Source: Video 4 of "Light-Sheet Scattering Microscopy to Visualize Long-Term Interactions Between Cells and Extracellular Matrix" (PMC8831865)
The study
The authors test label-free light-sheet scattering microscopy (LSSM), which forms images from elastically scattered laser light, as a way to film collagen matrices and the cells embedded in them, and compare it with light-sheet fluorescence microscopy.

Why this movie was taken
It is part of the live-cell tests of LSSM. SK-MEL-5 cells (human melanoma line) loaded with the dye calcein red-orange were embedded in rat tail collagen (2 mg/ml) labelled with Atto 488. The same field is shown twice: left, scattering (grey, no label needed); right, fluorescence (collagen green, calcein-loaded cells red). A single slice is shown from z-stacks of 52 slices, 0.82 µm apart, taken at 37 °C every 30 s for 35.5 min. The printed clock runs from 00:00 to 35:30 (min:s). Playback is slowed at some time points, so many video frames are repeats. The length of the scale bar is not stated for the movie; it is 20 µm in the related figure.

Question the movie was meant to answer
What can be seen of the cells, the collagen and the spaces between them in each imaging mode, and how does it change over time?

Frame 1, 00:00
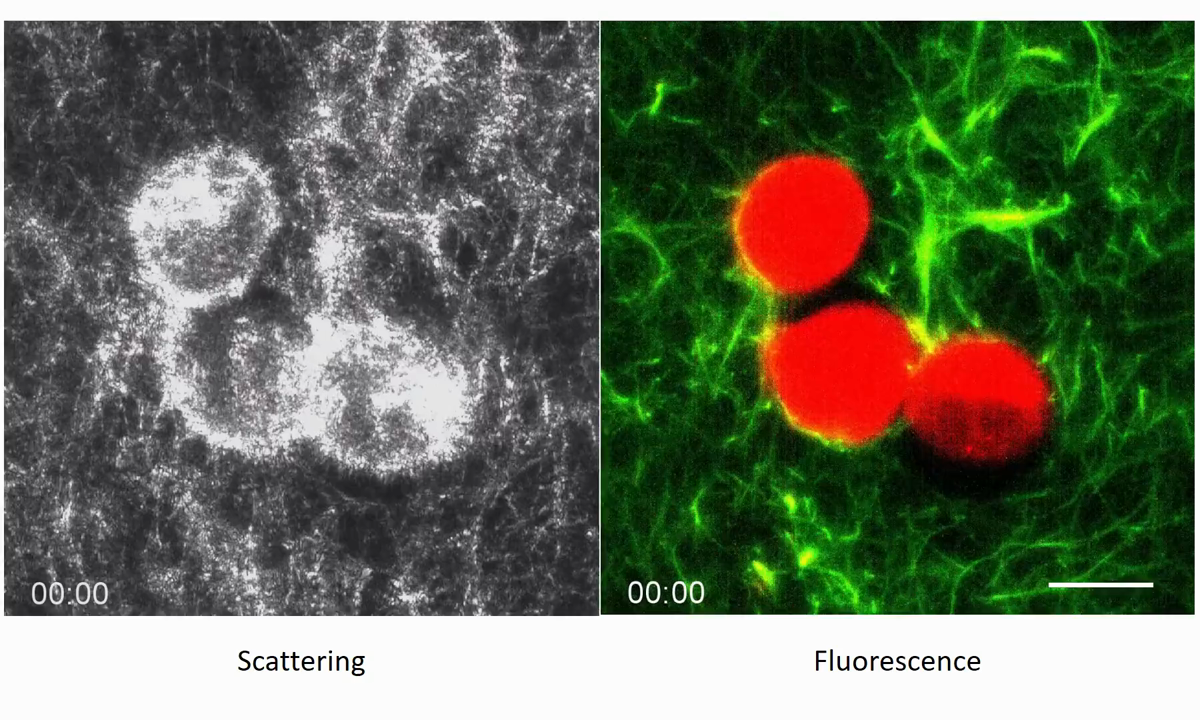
Three SK-MEL-5 melanoma cells sit in a network of rat tail collagen I fibrils, with fluid-filled pores between them. Melanoma cells in such gels generally grip fibrils through integrins and pull with actomyosin, or squeeze through the pores by blebbing, and the matrix resists or yields. The experiment asks how much of this exchange scattering alone can reveal, since it reports refractive-index differences in membranes, organelles and fibrils, whereas fluorescence reports only labelled collagen and calcein.

At the start the cells are rounded, with no long protrusions, so they probably have not yet spread after embedding. Calcein fills two cells up to the display limit, which fits intact membranes and active esterases but cannot show how evenly the dye is spread. The third, touching the middle cell, is bright in one half and dim in the other; this could be a large bleb or dye-poor compartment, uneven dye retention, or shadowing of the light sheet. Scattering shows granular interiors and strong edges that the saturated dye hides.

Collagen lies against parts of the cell borders and forms thicker bundles near the junction of the two touching cells, but one frame cannot show whether they are under tension. Dark gaps between the upper and middle cells and beneath the third, seen in both modes, are probably fibre-poor spaces, although shadowing could contribute.

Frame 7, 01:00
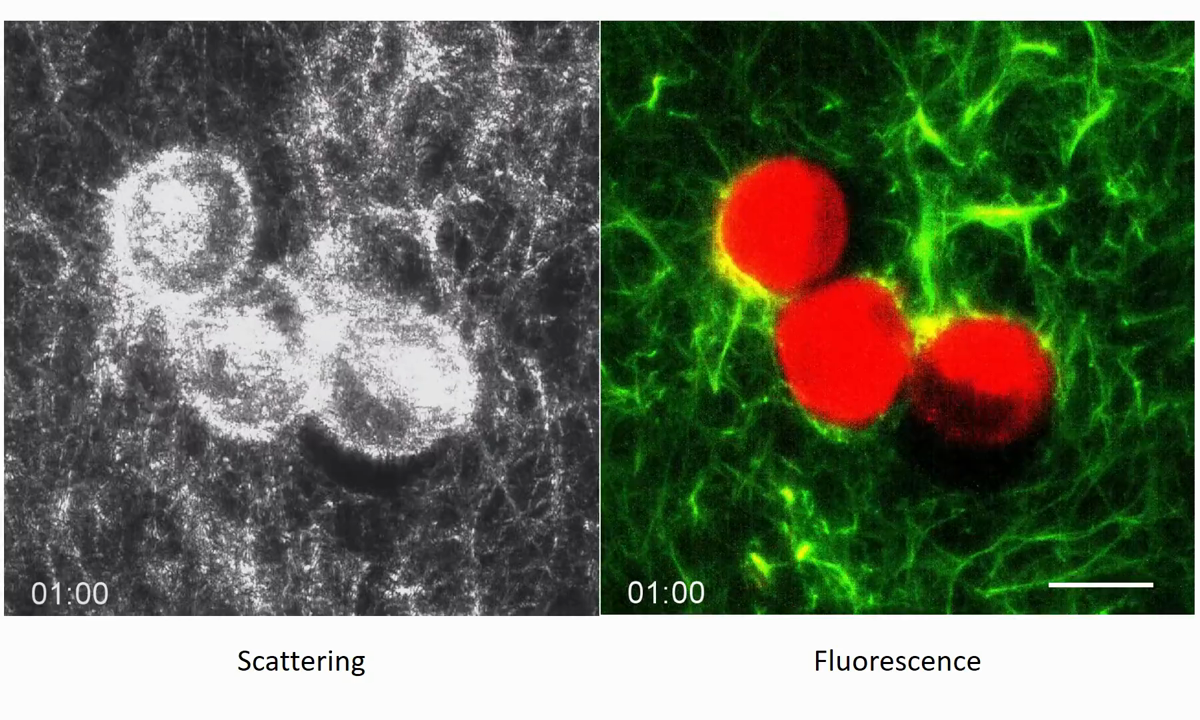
The three melanoma cells are moving through the collagen while staying round. The whole field, distant bundles included, slides about 1.3 µm in this minute if the bar is 20 µm, so part of the motion is drift. Relative to the matrix each cell still moves roughly 3 µm, in different directions: the upper cell sideways toward its collagen-lined side, the middle and third cells upward, closing the gap between upper and middle.

Collagen brightens along the advancing side of the upper cell and above the junction of the other two, as expected if the cells push fibrils together locally. Fibre-poor space widens behind the upper and third cells, suggesting the matrix does not spring back at once. Such speed without long protrusions fits the rounded, blebbing, contractile state known from other melanoma lines on collagen (PMC4651903) better than slow integrin-based crawling, although force and blebs are not resolved here.

A dye-poor zone appears on the upper cell's trailing side, while the third cell's boundary tilts, perhaps through rotation or internal rearrangement. The upper cell's zone has a straight edge running parallel to the streaks in the scattering image, so shadowing of the light sheet may produce part of it.

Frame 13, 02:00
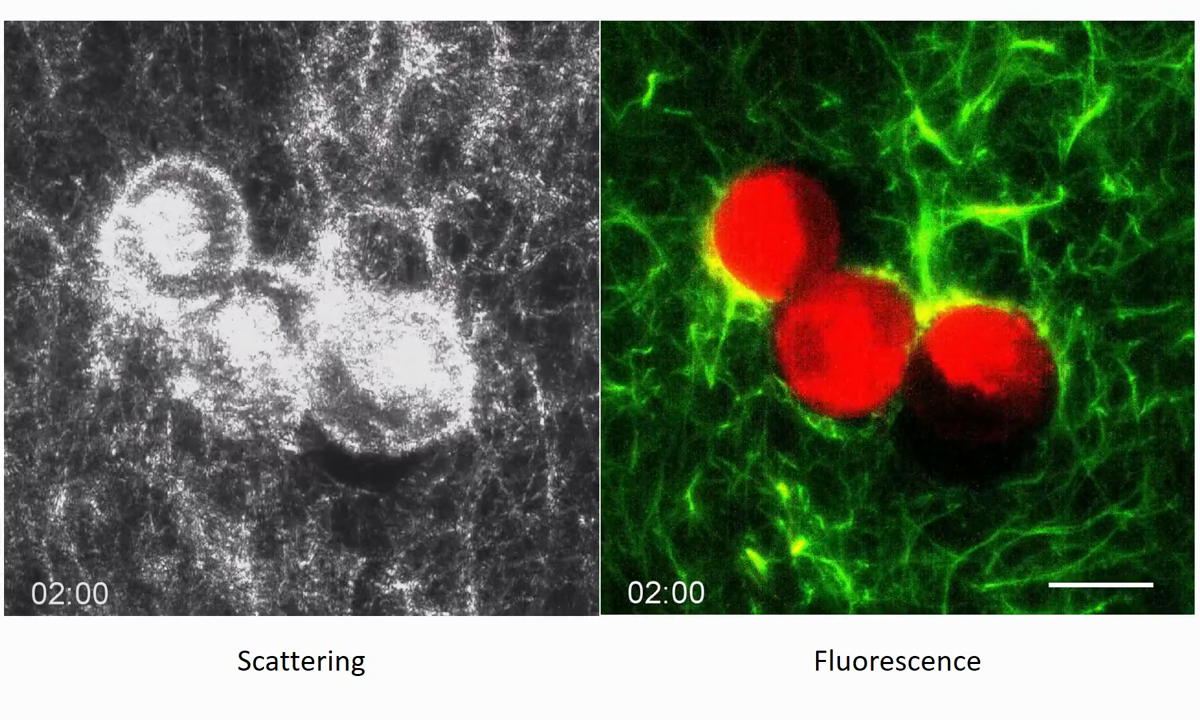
The melanoma cells are polarising internally, each separating a granular, dye-rich body from a clearer lobe. In the upper cell the dye-poor zone widens away from its collagen-lined side. Scattering shows organelle-rich material packed on the opposite side and a membrane rim around the clear part, so the dim zone belongs to the cell, although its straight dye edge at 01:30 may still owe something to shadowing. The third cell's dim part darkens and its bright part shifts up, while the middle cell, briefly flattened, rounds again and develops patchy dye.

The upper and third cells' clear lobes face fibre-poor spaces, so they are probably large blebs swelling where collagen offers little resistance. Free calcein should equilibrate within seconds, however, so the boundary suggests dye retention in the organelle-rich body or restricted exchange; rotation through the slice could also contribute.

Movement slows to about 2 µm per minute relative to the matrix, while the whole field drifts by another 1 µm or so. The lobes trail rather than lead, weakening the earlier case for simple leading-bleb migration. Collagen remains concentrated along the advancing sides.

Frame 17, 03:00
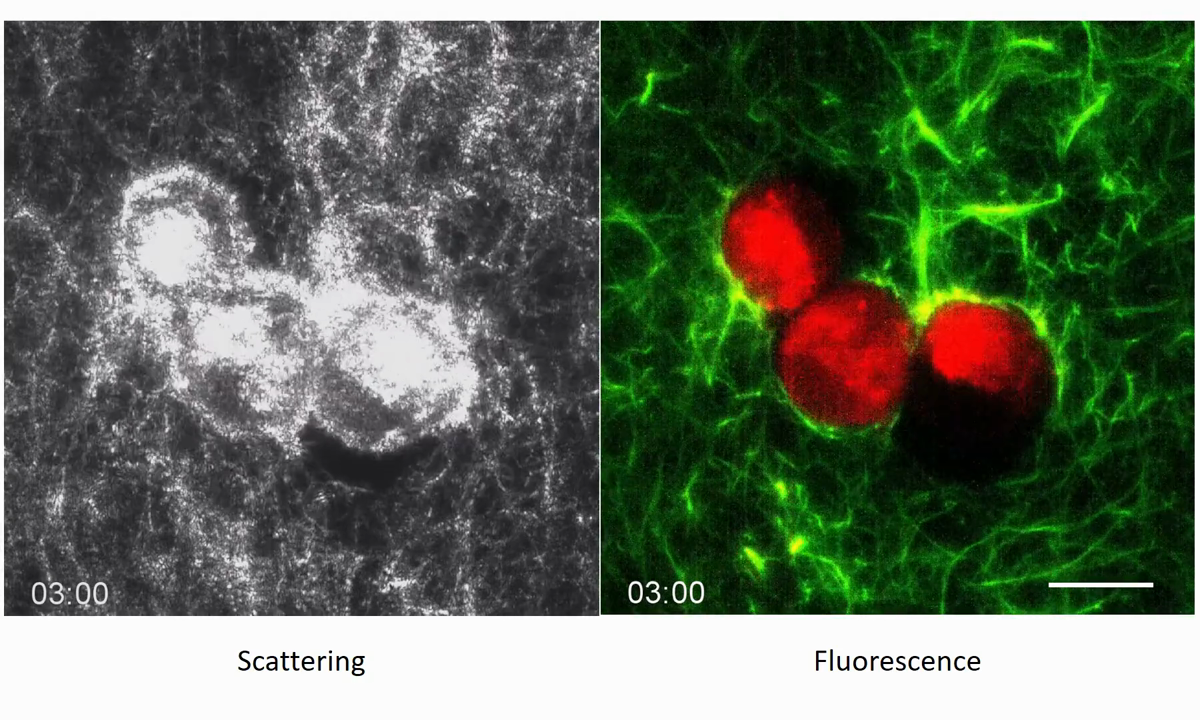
The middle melanoma cell now develops a clear lobe too, as its calcein thins at the lower left and gathers into an uneven band. Scattering shows a matching grey, rimmed compartment beside its granular body. The upper cell's dye-rich body shrinks to a tilted oval surrounded by a paler margin. Its organelles are probably drawing away from the cortex, although rotation or movement through the slice could look similar, and dimming in these two cells could include dye loss or bleaching.

The upper cell also backs 2–3 µm away from its collagen-lined side, and the collagen there weakens. The middle cell moves down, losing collagen signal above while a thin rim sharpens below. These reversals revise the earlier picture of steady advance: the cells are shifting back and forth, and some matrix compression may relax.

The third cell hardly moves. Its lower lobe is nearly dye-free, but scattering still outlines it above a truly dark crescent, separating cell from probable fibre-poor space that fluorescence merges.

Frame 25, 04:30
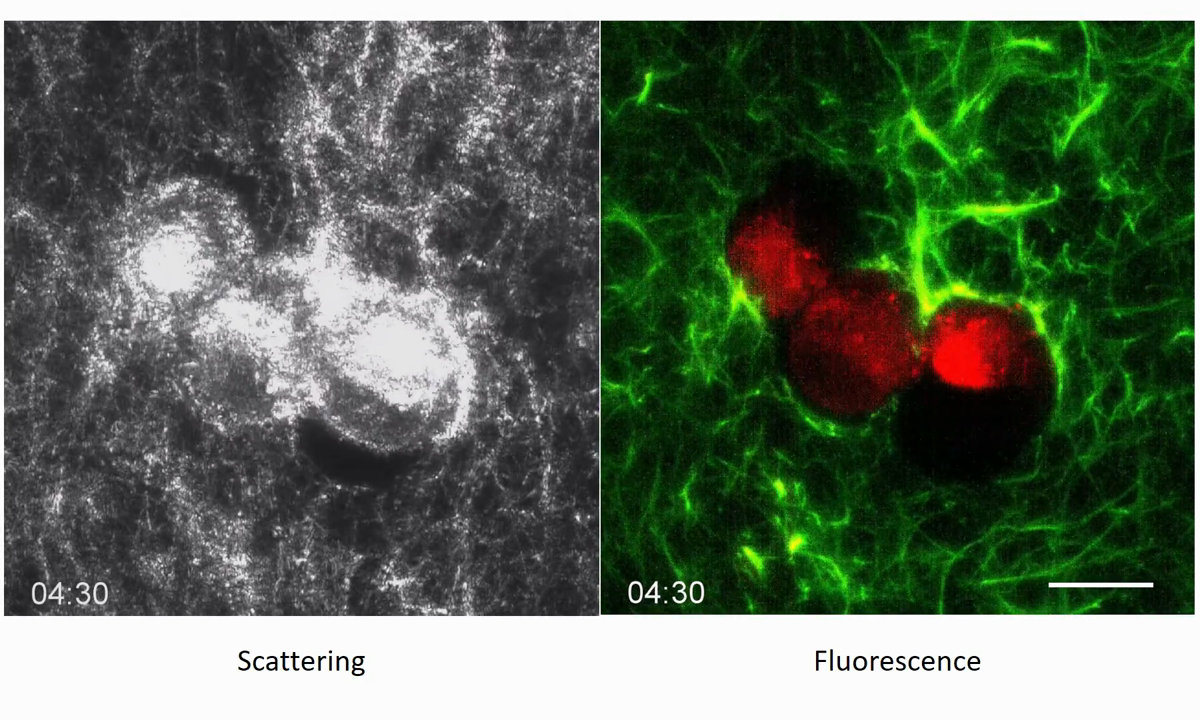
The upper and middle melanoma cells are losing calcein signal. Both fade steadily, roughly by a third to a half in their brightest parts, while the labelled collagen holds its intensity, so a general drop in illumination is unlikely. The third cell's body stays bright, but at the display limit, which could hide some loss. The dye may be leaking or being pumped out, bleaching, or leaving the slice with its cytoplasm. Leakage would mean the membranes no longer hold calcein as the first note inferred. Together with large clear lobes and little net travel, that makes stress or injury blebbing a serious alternative to migration, though the cells have not visibly collapsed.

The third cell's dye-rich body contracts into a compact mass with a flatter boundary against the clear lobe, suggesting its contents remain segregated. Calcein specks appear briefly along the lobe's edge at 03:30, perhaps vesicles or cytoplasm crossing the slice.

The middle cell shifts 2–3 µm up toward the third, leaving its lower collagen rim behind, so those fibrils do not follow at once. Collagen gathers along its upper edge, probably through renewed pushing, while distant bundles stay nearly fixed.

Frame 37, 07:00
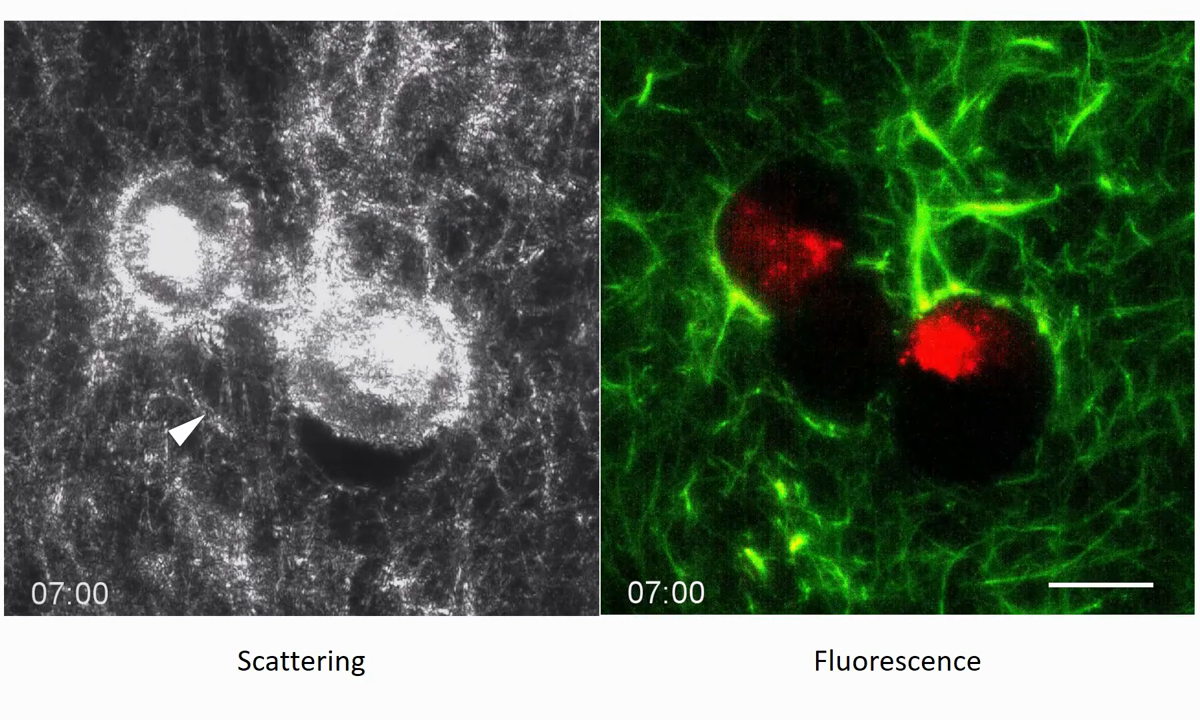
The middle melanoma cell has largely vanished from this slice, and thin strands now cross its former place. Its granular body recedes toward its neighbours, calcein fades through 06:30, and by 07:00 scattering no longer shows its rounded outline. Losing both signals makes dye leakage or bleaching alone insufficient; the cell has probably moved out of plane, although collapse remains possible. The space stays free of labelled collagen, with the lower rim intact, so the network has not closed in. Beside the added arrowhead, scattering resolves several fine, nearly parallel strands running from beneath the upper cell toward the collagen rim. They carry no detectable collagen label or calcein, so they are probably retraction fibres or membrane tethers left as the cell edge withdrew; bare fibrils cannot be excluded.

The upper cell shifts away from the vanished cell, gathering collagen along its outer side and becoming a rounder, rimmed body as the neighbouring dark gap shrinks. Its brightest calcein collects toward the vanished cell, apart from its scattering-dense core, correcting the earlier assumption that dye-rich and organelle-rich regions coincide. The third cell's dye mass moves toward the collagen-lined junction and becomes ragged, while its dye-poor lobe persists.

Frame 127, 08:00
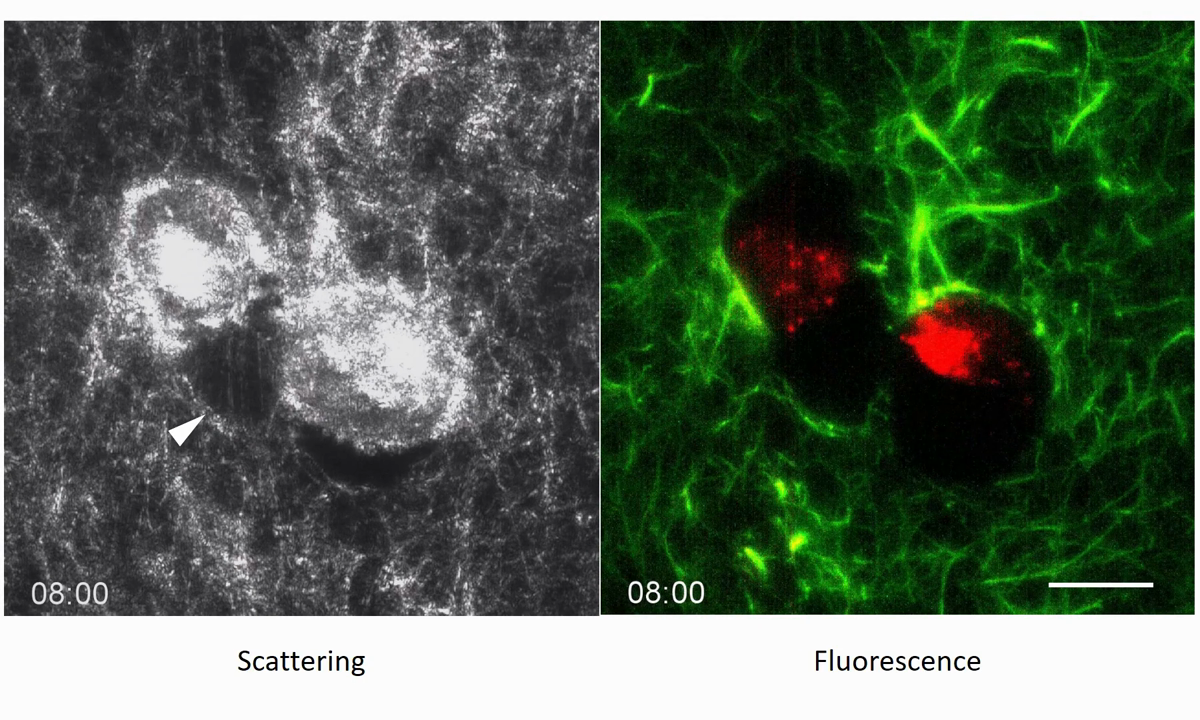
The middle melanoma cell's former place opens into a fluid-filled cavity still bridged by fine strands. Scattering from the surrounding haze falls in steps until a dark, rounded space lies beside the two remaining cells. Against it at least three straight strands, 2–4 µm apart, span roughly 15 µm from the upper cell's underside to the collagen rim near the arrowhead. They change spacing between time points, so they are not fixed illumination streaks, although they do run along the same direction. Without collagen label, they are probably retraction fibres or membrane tethers holding the cell to the matrix or to hidden cell material. The rim stays put, so the matrix keeps the cell's imprint for now. Fluorescence is dark here and misses both the clearing and the strands.

The upper cell's scattering-dense core moves back about 4 µm toward the cavity, reversing its earlier retreat. Its calcein dims and breaks into specks, suggesting that cytosolic dye is being lost while some remains in vesicles or organelles, though its membrane rim persists.

The third cell's dye mass spreads into a wedge, with specks along the edge of its clear lobe. Its scattering body extends slightly into the dark crescent below, probably swelling or shifting into space where collagen offers little resistance.

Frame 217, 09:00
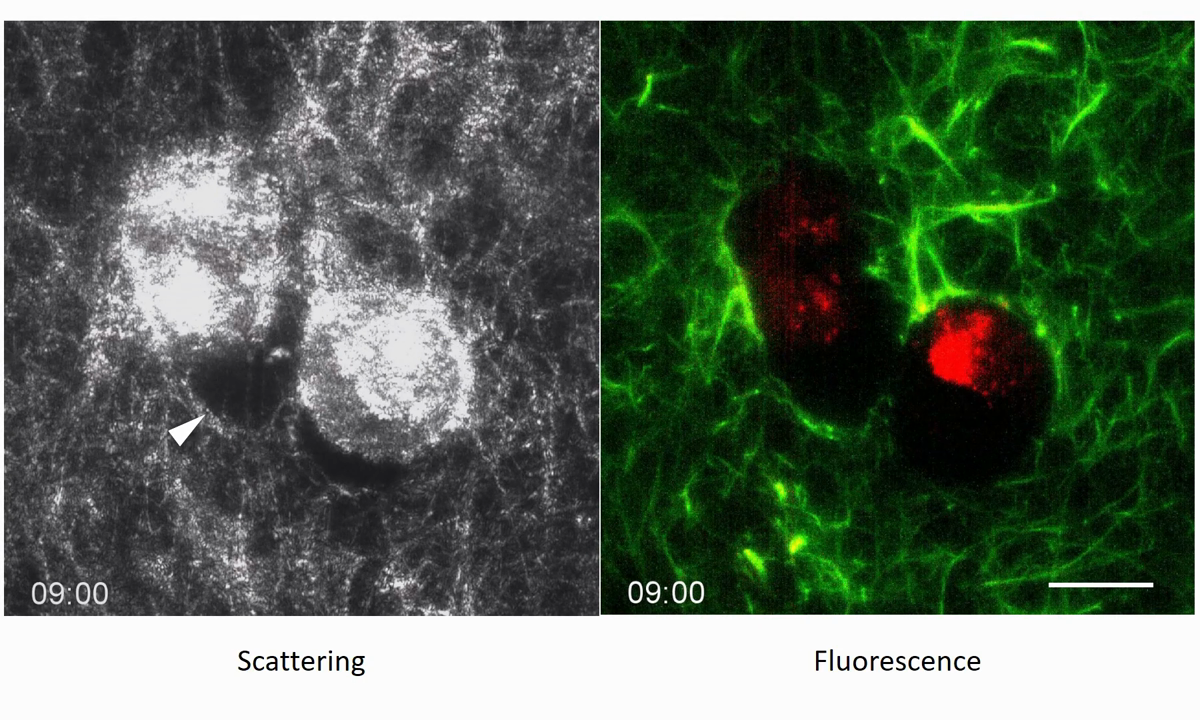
The upper melanoma cell advances toward the cavity while a second body appears behind it. Its original core moves about 6 µm down, and its lower margin broadens into the cavity. On the opposite side, where its clear lobe had been, a new scattering-dense mass appears by 08:30 and thickens by 09:00, separated from the original core by a grey band; faint calcein specks come with it. The new mass could be part of the vanished middle cell arriving from another depth, material rotating into the slice, or cytoplasm flowing into a large bleb as happens in other blebbing cells. Two masses alone do not indicate division.

The strands across the cavity persist as it shortens, but become fainter and fewer, with about two still clear at 09:00. They survive for at least two minutes, which fits tethers that stay attached while the cell comes back toward them.

A dark channel opens between the upper and third cells. The third cell rounds up, its calcein gathers into a compact mass, and its lower side spreads into part of the dark crescent, suggesting rotation or rearranged contents. Collagen around both barely moves, so this reshaping happens mostly within existing matrix spaces.

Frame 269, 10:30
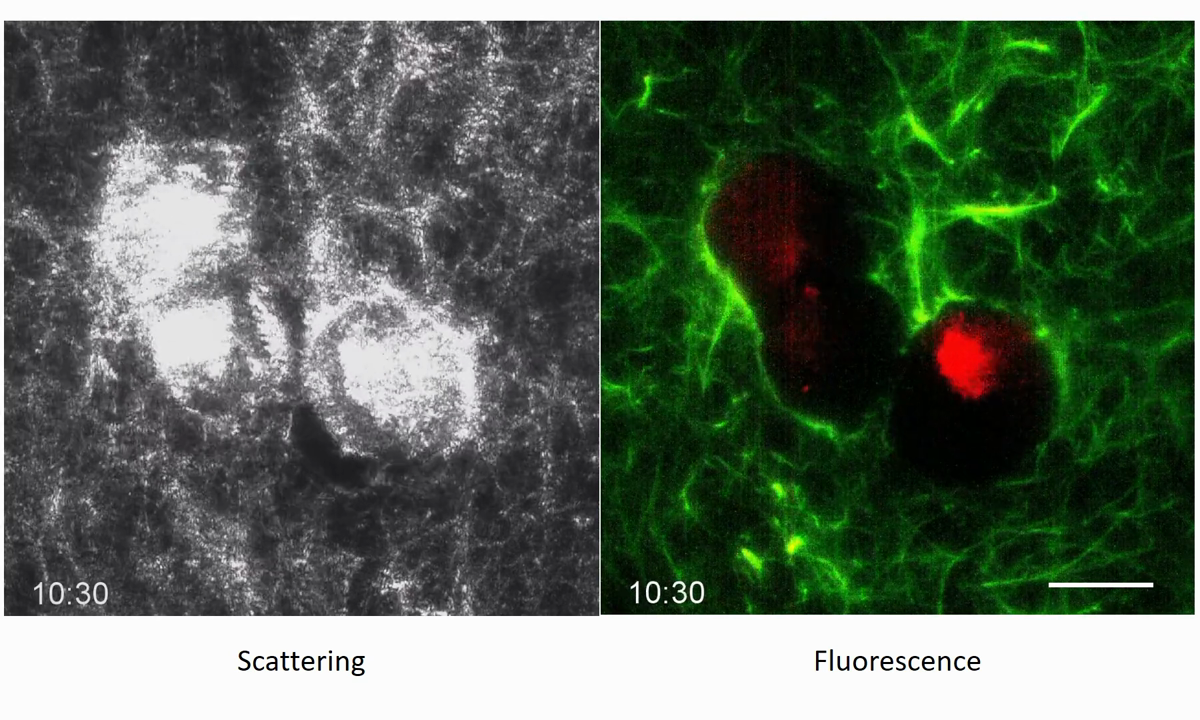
The middle cell's cavity is occupied again, most likely by the cell that had been the upper one. Its dense core slides another 8 µm or so in small steps between 09:00 and 10:30, and a greyer margin now reaches nearly to the old collagen rim, which has stayed in place. The mass that appeared behind it has filled the upper position. The two bodies meet at a narrow waist, each with its own core and faint calcein. This weakens the reading of cytoplasm flowing into a bleb and favours two cells, the newcomer perhaps being the missing middle cell returning through another depth. From here "upper" and "middle" name the positions, not proven identities.

The body now in the upper position shifts outward by roughly 4 µm, and collagen gathers into a continuous rim along that side, consistent with local pushing. Its calcein is dim and diffuse, and stops along a straight line that stays put in the image, so shadowing probably hides some of it.

The third cell's dye contracts further into a ragged clump while scattering shows a much larger granular body, so calcein marks only part of the cell. The dark crescent beneath it shortens as textured material occupies one end.

